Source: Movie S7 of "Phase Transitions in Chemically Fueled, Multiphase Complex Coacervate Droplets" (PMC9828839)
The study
The authors make cell-free droplets from a short peptide and polyanions, polystyrene sulfonate (pSS) and, in most experiments, the RNA poly-U (pU). A carbodiimide fuel converts the peptide into a short-lived activated form that binds polyanions; water deactivates it again. They ask how this reaction cycle affects the droplets.

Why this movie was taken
If S7, it is a control without pU, with pSS, peptide and 50 mM fuel; if S6, pU is also present. Confocal microscopy, single panel. Red is presumably Cy5-labelled pSS. Green is unsure: elsewhere it marks pU through Cy3-A15, but the dye used here is not stated. The printed clock, presumably time since fuel addition, runs from 18.96 to 32.92 min, about 2.4 s per distinct frame. Scale bar 3 µm.

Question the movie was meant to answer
How do the size, number and interior of the droplets change during this later part of the reaction cycle?

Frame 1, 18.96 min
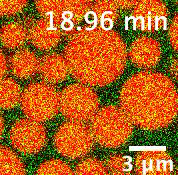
This is a cell-free system in which a reaction cycle sustains liquid droplets. Carbodiimide fuel activates the peptide, in this chemistry probably by turning its acidic end into an anhydride. That removes negative charge, so the cationic peptide can bridge chains of polystyrene sulfonate (pSS) and condense with them into a coacervate. Water hydrolyses the activated peptide, weakening the bridges, so the droplets last only while fuel-driven activation keeps pace with deactivation. The experiment asks what happens as that balance tips: whether droplets fuse, shrink, or hollow out as material leaves. If this is the control without RNA, it also tests whether pSS and peptide alone are enough.

At nearly 19 min the condensed state still holds. Labelled pSS is strongly concentrated in crowded, rounded droplets roughly 2–5 µm wide, with little between them. The round outlines fit a liquid shaped by surface tension, and the size range probably reflects earlier fusion. Several droplets touch without visibly merging, although one frame cannot show whether fusion is slow or about to occur. Their interiors look uniform at this noise level, with no resolvable vacuole. The second dye is detectable inside the droplets and dimly in the surrounding solution, but its identity is uncertain, so I would not read it as RNA.

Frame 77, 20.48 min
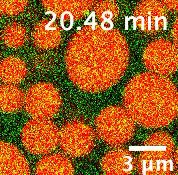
The droplets are still condensed, but the population is thinning, at least partly through coalescence. The largest droplet holds its size for over a minute while smaller neighbours rest near it. At 20.36 min a neighbour below still touches it; at 20.40 min a broad neck joins the two, at 20.44 min they are one egg-shaped body, and by 20.48 min only a slight elongation remains. Fusion and most of the rounding therefore take about 5–7 s, as expected of a liquid pulled round by surface tension. Because other droplets stay in contact for many seconds without merging, starting a fusion seems slower than completing one; surface charge or a thin solution film may hold them apart.

A second small neighbour loses most of its apparent size in about ten seconds and then vanishes, leaving a faint pSS haze. Nearby droplets of similar size do not shrink with it, so sinking out of the focal plane is more likely than dissolution, although one plane cannot settle it. Elsewhere some droplets look smaller and others larger, so uniform shrinkage is not established, although the gaps have widened. No vacuoles are resolved.

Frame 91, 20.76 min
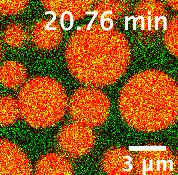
Coalescence is now clearly coarsening the population, and the droplets still behave as liquids. Two touching droplets to the left join into a peanut shape by 20.64 min and are one sphere by 20.72 min, so surface tension rounds the product within about 5 s. Over the same seconds, the second-largest droplet absorbs the neighbour it had been touching, then rounds up. The largest droplet has also relaxed to a circle, which supports the earlier fusion reading. In both new fusions, the product's diameter roughly matches the combined volume of its parents, so the pSS-peptide material is being merged, with no obvious loss to dissolution over these seconds.

A droplet also appears as a faint disc below the largest one and grows to about 3 µm within 15 s. It is probably settling into the focal plane, since new condensation this fast seems unlikely. That makes drift out of focus more plausible for the small neighbour that vanished earlier. Interiors remain without resolvable vacuoles.

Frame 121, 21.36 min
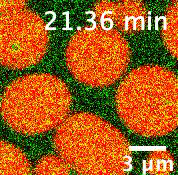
Coalescence now dominates and runs as a cascade, with fusion products becoming parents within seconds. Below the former largest droplet, the touching pair merges at 21.12 min and is round by about 21.24 min. Its product contacts a lower neighbour by 21.28 min, and at 21.36 min they form one large, still-elongated body. The left droplet likewise joins its neighbour, so the pSS-peptide phase remains fluid. The former largest droplet keeps its diameter of about 5.1 µm for all 36 s, which argues against rapid general dissolution.

At the upper left, a third droplet rises into the focal plane between two small ones at 21.20–21.24 min, and by 21.28 min they are replaced by one much larger, irregular body that rounds up. They hold too little visible material to form it alone, so droplets outside the plane or field probably contributed. By 21.36 min a spot about 0.5 µm wide inside it is poor in pSS but brighter in the second dye than the condensate around it. The right droplet, which bulges at 21.00 min as if it had just fused, carries a fainter spot of the same kind from about 21.04 min. These are the first plausible inclusions. Both follow fusion, so trapped material is possible, but trapped solution alone would not be dye-rich; early hollowing as peptide deactivates remains an alternative.

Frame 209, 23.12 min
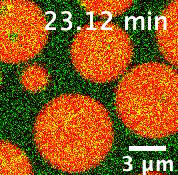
Coalescence continues, then pauses as the droplets become fewer and farther apart. The left droplet joins the elongated body through a neck at 21.40–21.44 min, and a small third droplet below merges into the same body by about 21.52 min. The product is nearly round, and about 6.9 µm wide, by 21.7 min, roughly their combined volume. The upper-left droplet absorbs a neighbour at 22.00–22.08 min and keeps its pSS-poor spot. At 22.48–22.56 min the large lower droplet takes in another small partner. No further fusion is seen up to 23.12 min, when it measures about 6.4 µm; slow pSS-peptide loss or a focus shift could explain the difference.

Its right-hand neighbour grows from about 5.8 to 6.2 µm and bulges at 22.00 min, so it too probably fused, and general dissolution is still not shown. That neighbour also stays against the droplet above it for about a minute without merging, supporting a barrier to starting fusion.

The upper-left spot persists for almost two minutes, making it a genuine inclusion. It grows only to about 0.8 µm and holds more second dye than the condensate or the solution outside, so it is not simply trapped solution. The right droplet's spot also persists and slowly loses pSS, so it is probably a second nascent vacuole rather than noise.

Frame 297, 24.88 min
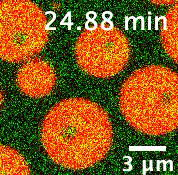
The droplets now appear to enter general dissolution, as hydrolysis of activated peptide probably outpaces dwindling fuel. The three best-framed large droplets shrink together without fusing: diameters fall from about 6.4 to 5.8, 6.2 to 5.7 and 5.0 to 4.4 µm, roughly a quarter of their volume. The similar loss at each size suggests material leaves from the surface. A focus shift could contribute, but the outlines stay sharp.

They also hollow further. The first pSS-poor inclusion widens to about 1 µm, and the right droplet's long-standing spot deepens. Two droplets with no clear earlier inclusion gain one: the upper middle droplet from about 23.4 min and the large lower droplet clearly by 23.9 min. Neither visibly fuses, which favours internal demixing over trapped solution for these two. Perhaps core peptide deactivates faster than it can be replenished; related pSS-peptide droplets hollow as fuel runs low, with larger ones doing so sooner, and the same cause was proposed (PMC10582082).

The small droplet fades to about 1.7 µm until a neighbour comes into view beside it at 23.84–23.88 min. They touch and join at 23.92–23.96 min, forming one round 3.6 µm droplet by 24.00 min. It shrinks to about 3.1 µm without a resolvable vacuole.

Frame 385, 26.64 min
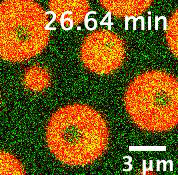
Dissolution continues steadily, and material is still leaving mainly through the droplet surfaces. With no visible fusion among them, the four best-followed droplets shrink from about 5.8 to 5.1, 5.7 to 5.0, 4.4 to 3.6 and 3.1 to 2.2 µm. These broadly similar diameter losses, slightly greater for the small ones, take about a third of the volume from the largest but roughly two thirds from the smallest. The remaining pSS phase stays bright, though the display is too near saturation to show modest thinning, as expected if peptide and pSS are released at the boundary while the interior stays condensed. Droplets entering from the edges are probably drifting in, not newly condensing.

Hollowing depends on size. In the two large central droplets the inclusions widen to roughly 1.2–1.3 µm, one per droplet. They have lost most of their pSS signal but not the second dye, which remains about 1.7–2 times as strong as in the outside solution, close to or above its level in the surrounding condensate. They are therefore pSS-poor vacuoles that hold or gather this dye, not simply pockets of outside solution. The 4.4 µm droplet's inclusion stays near 0.6 µm and becomes hard to see; the smallest shows none. Probably fresh activated peptide reaches small cores but not large ones, although vacuoles outside the focal plane would be missed.

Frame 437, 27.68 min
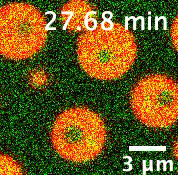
The droplets are dissolving faster, as expected if hydrolysis increasingly outruns fuel-driven activation. The two large vacuolated droplets shrink from about 5.0 to 4.4 µm in one minute, losing diameter at roughly 0.6 µm/min compared with 0.4 before. The smallest falls from 2.1 to about 1.4 µm and its pSS signal weakens, partly because so little depth remains in the focal section. This shared rate still fits loss through the surface.

Coalescence also continues. The unhollowed droplet shrinks to about 3.1 µm as a larger neighbour drifts down to it; between 27.52 and 27.68 min they merge and round up. The 4.8 µm product matches their combined volume, so the remaining pSS-peptide phase is still fluid. Its new vacuole was probably inherited, since the incoming neighbour already showed a pSS-poor spot.

Existing vacuoles barely widen, but occupy more of each shrinking droplet. The upper-left one loses contrast only in the latest frame, perhaps by moving out of focus.

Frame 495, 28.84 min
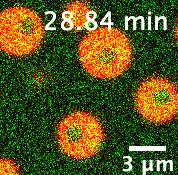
Dissolution keeps the faster pace reached earlier, and with no visible fusion the droplets are now only losing material. The three best-framed vacuolated droplets go from about 4.5 to 3.8, 4.4 to 3.7 and 4.8 to 4.4 µm, roughly 0.6 µm/min for the first two and somewhat less for the recently fused one. Their pSS stays concentrated and their outlines round, so surface loss still fits.

The second dye becomes more concentrated in the shrinking condensate: its signal there is now about 2.2 times that outside, against about 1.5 times near 23 min. The dye may stay behind as pSS and peptide leave, or the phase may be changing composition; some leakage from the pSS signal is not excluded.

The smallest droplet shows the end state: still a distinct pSS spot at 28.24 min, it fades to a haze in the same place by 28.48 min. Fading in place favours dissolution, though sinking out of focus could contribute.

Each vacuole persists near 1.1–1.3 µm without bursting or visible expulsion. Growth has probably stalled because fresh activated peptide reaches the core more easily in a smaller droplet, while the contents cannot quickly escape. The upper-left vacuole is clear again by 28.48 min, so its brief loss of contrast was probably focus or noise, not closure.

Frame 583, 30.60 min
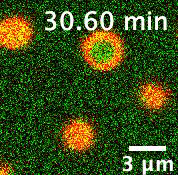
Three of the four followed droplets lose their vacuoles, most likely by expelling them. Each off-centre vacuole is open in one frame and gone in the next, within 2.4 s: the lower droplet between 28.84 and 28.88 min, the upper-left between 29.08 and 29.12, the right between 29.24 and 29.28. Each outline contracts by 0.2–0.3 µm in the same step, while the other droplets do not jump with it, so a general focus shift or slow refilling does not fit. No escape of contents is resolved, and the contraction exceeds what the visible vacuole explains, so recoil, tilting or some pSS loss may contribute. In related pSS-peptide droplets, vacuoles are expelled when the surrounding phase becomes too thin (PMC10582082). None returns here.

The largest followed droplet instead hollows as it dissolves, becoming a pSS shell around an aqueous core. It shrinks from about 4.4 to 3.4 µm while its more central vacuole widens from 1.2 to 1.9 µm, so roughly 60% of the condensed volume is gone. Hydrolysis probably now wins inside as well as at the surface, so vacuole growth has not stalled here. The core's second-dye signal is more than twice the outside solution's and at least matches the shell's, so dye is probably retained. All droplets dim near 30.4 min and brighten again by 30.52 min, showing focus drift, so apparent shrinkage of the lower and right droplets to about 2.5 and 2.1 µm overstates true loss.

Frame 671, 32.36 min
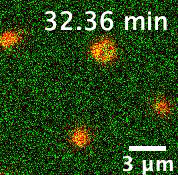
The hollow droplet abruptly loses most of its vacuole. Until 31.20 min its pSS shell thins around a roughly 1.9 µm core. In the next frame, 2.4 s later, the core has closed to a pore about 0.5 µm wide and the diameter has dropped from about 3.2 to 2.8 µm. That is a little below what the shell's volume closing inward predicts, so most of its pSS-peptide material stays. Rupture of the thinned wall, with surface tension rapidly closing the fluid shell, is the likely cause; such collapses are known in related pSS-peptide droplets (PMC10582082). No escape of the contents is resolved. Before collapse the second-dye signal in the core was about 2.7 times that outside and exceeded the shell's own, so blur from the shell cannot explain it and dye was probably retained. The speed and contraction resemble the three earlier vacuole losses, which strengthens expulsion for those too.

Closure is incomplete. The small pSS-poor pore persists for the next minute, drifts off centre, and by about 32.3 min leaves the pSS thinner on one side.

Dissolution continues: this droplet reaches about 2 µm, the lower one 1.5 µm, and the right one becomes a dim spot of 1.0–1.2 µm, consistent with activated peptide running out.

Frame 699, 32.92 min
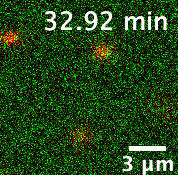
The pSS-peptide phase is now close to disappearing, as expected if too little activated peptide remains to bridge the pSS chains. The collapsed droplet shrinks from about 2 µm to a dim remnant of 1.0–1.4 µm in half a minute. Its off-centre pSS-poor region is still visible to about 32.5 min, leaving pSS brightest on one side, and is lost as the whole droplet fades; it never reopens into a shell. The right droplet fades almost into the surrounding solution, mostly by 32.56 min, and the lower one is left as a haze. Both fade in place with no visible fusion, so their pSS is probably dispersing as soluble chains. The left droplet also shrinks but stays brighter, so dissolution is not quite complete.

The collapsed droplet's apparent loss, over 1 µm/min, exceeds the earlier rate of about 0.6. Small droplets may dissolve faster because of their curvature, but several dim together after 32.80 min, so focus drift probably exaggerates it.

Across the movie, coalescence first makes fewer, larger droplets; then surface loss, hollowing and sudden vacuole loss consume them. If this is the control, vacuoles do not require RNA, which agrees with related RNA-free pSS-peptide droplets that hollow into shells (PMC10582082).

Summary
Carbodiimide fuel activates a peptide that condenses with polystyrene sulfonate (pSS) into liquid droplets; hydrolysis reverses activation, so the droplets last only while fuel keeps pace. At 18.96 min pSS is concentrated in about twenty crowded droplets, the larger ones about 5 µm wide. Coalescence dominates from about 20.4 to 22.6 min, and fused pairs round up within seconds, leaving fewer droplets up to nearly 7 µm wide. Later fusions are rare (23.96 and 27.6 min). From about 23 min the droplets shrink without needing to fuse, probably because hydrolysis outruns activation; diameters fall at about 0.3–0.4 µm/min at first and about 0.6 µm/min by 27–29 min. pSS-poor, dye-rich inclusions appear in two droplets between 21.04 and 21.36 min, just after apparent fusions, and in two more from about 23.4 to 23.9 min without visible fusion. Between 28.84 and 29.28 min three vacuoles vanish one after another, each within 2.4 s. A fourth droplet becomes a shell around a 1.9 µm core by 30.60 min, then collapses within 2.4 s after 31.20 min, keeping a small pore. At 32.92 min only small pSS remnants and hazes remain. Activation and hydrolysis themselves are inferred, not measured.

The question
The movie answers this largely. Number falls first by fusion, with size rising (18.96 to 21.36 min), and later as droplets fade in place (28.84 and 32.92 min). Size then declines steadily; the lower droplet goes from about 5.1 µm at 26.64 min to 3.8 µm at 28.84 min and a haze at 32.92 min. Interiors start uniform, gain pSS-poor vacuoles in larger droplets (26.64 and 28.84 min), and lose them in sudden steps, most likely by expulsion; one small pore lasts to about 32.5 min. The trends are clear, but one focal plane with drift makes counts and final shrinkage rates uncertain. The role of RNA cannot be judged, because its absence is not confirmed.

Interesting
First, large droplets hollow while the smallest followed does not, suggesting that activated peptide is used up before reaching large cores. Related pSS-peptide droplets also hollow sooner when larger, and the same cause was proposed (PMC10582082). I am fairly sure of the pattern, less of the cause, since two early inclusions follow fusions. Test it with size-sorted droplets in 3D, varying fuel, and with a fuel-free dissolution control.

Second, droplets of different sizes lose diameter at broadly similar rates (24.88 to 26.64 min), suggesting that release at the surface limits dissolution; the smallest lose somewhat more, so some diffusion limit is possible. In another pSS system with this peptide chemistry, the shrinkage rate constant was independent of droplet volume (PMC9400878); here the smallest droplet loses about two thirds of its volume while the largest loses one third. I am moderately sure, given focus drift. Test it by tracking volumes in z-stacks while varying pSS length.

Third, vacuoles hold much more second-dye signal than the solution, in the hollow droplet even more than its own shell, and they close within 2.4 s with a sudden contraction. The shell may retain solutes and release them on rupture. I am sure of the collapses and fairly sure of retention, because blur from the shell cannot exceed the shell; release itself is not seen. Test it with an identified inert dye, bleaching the core for recovery and imaging faster in 3D.

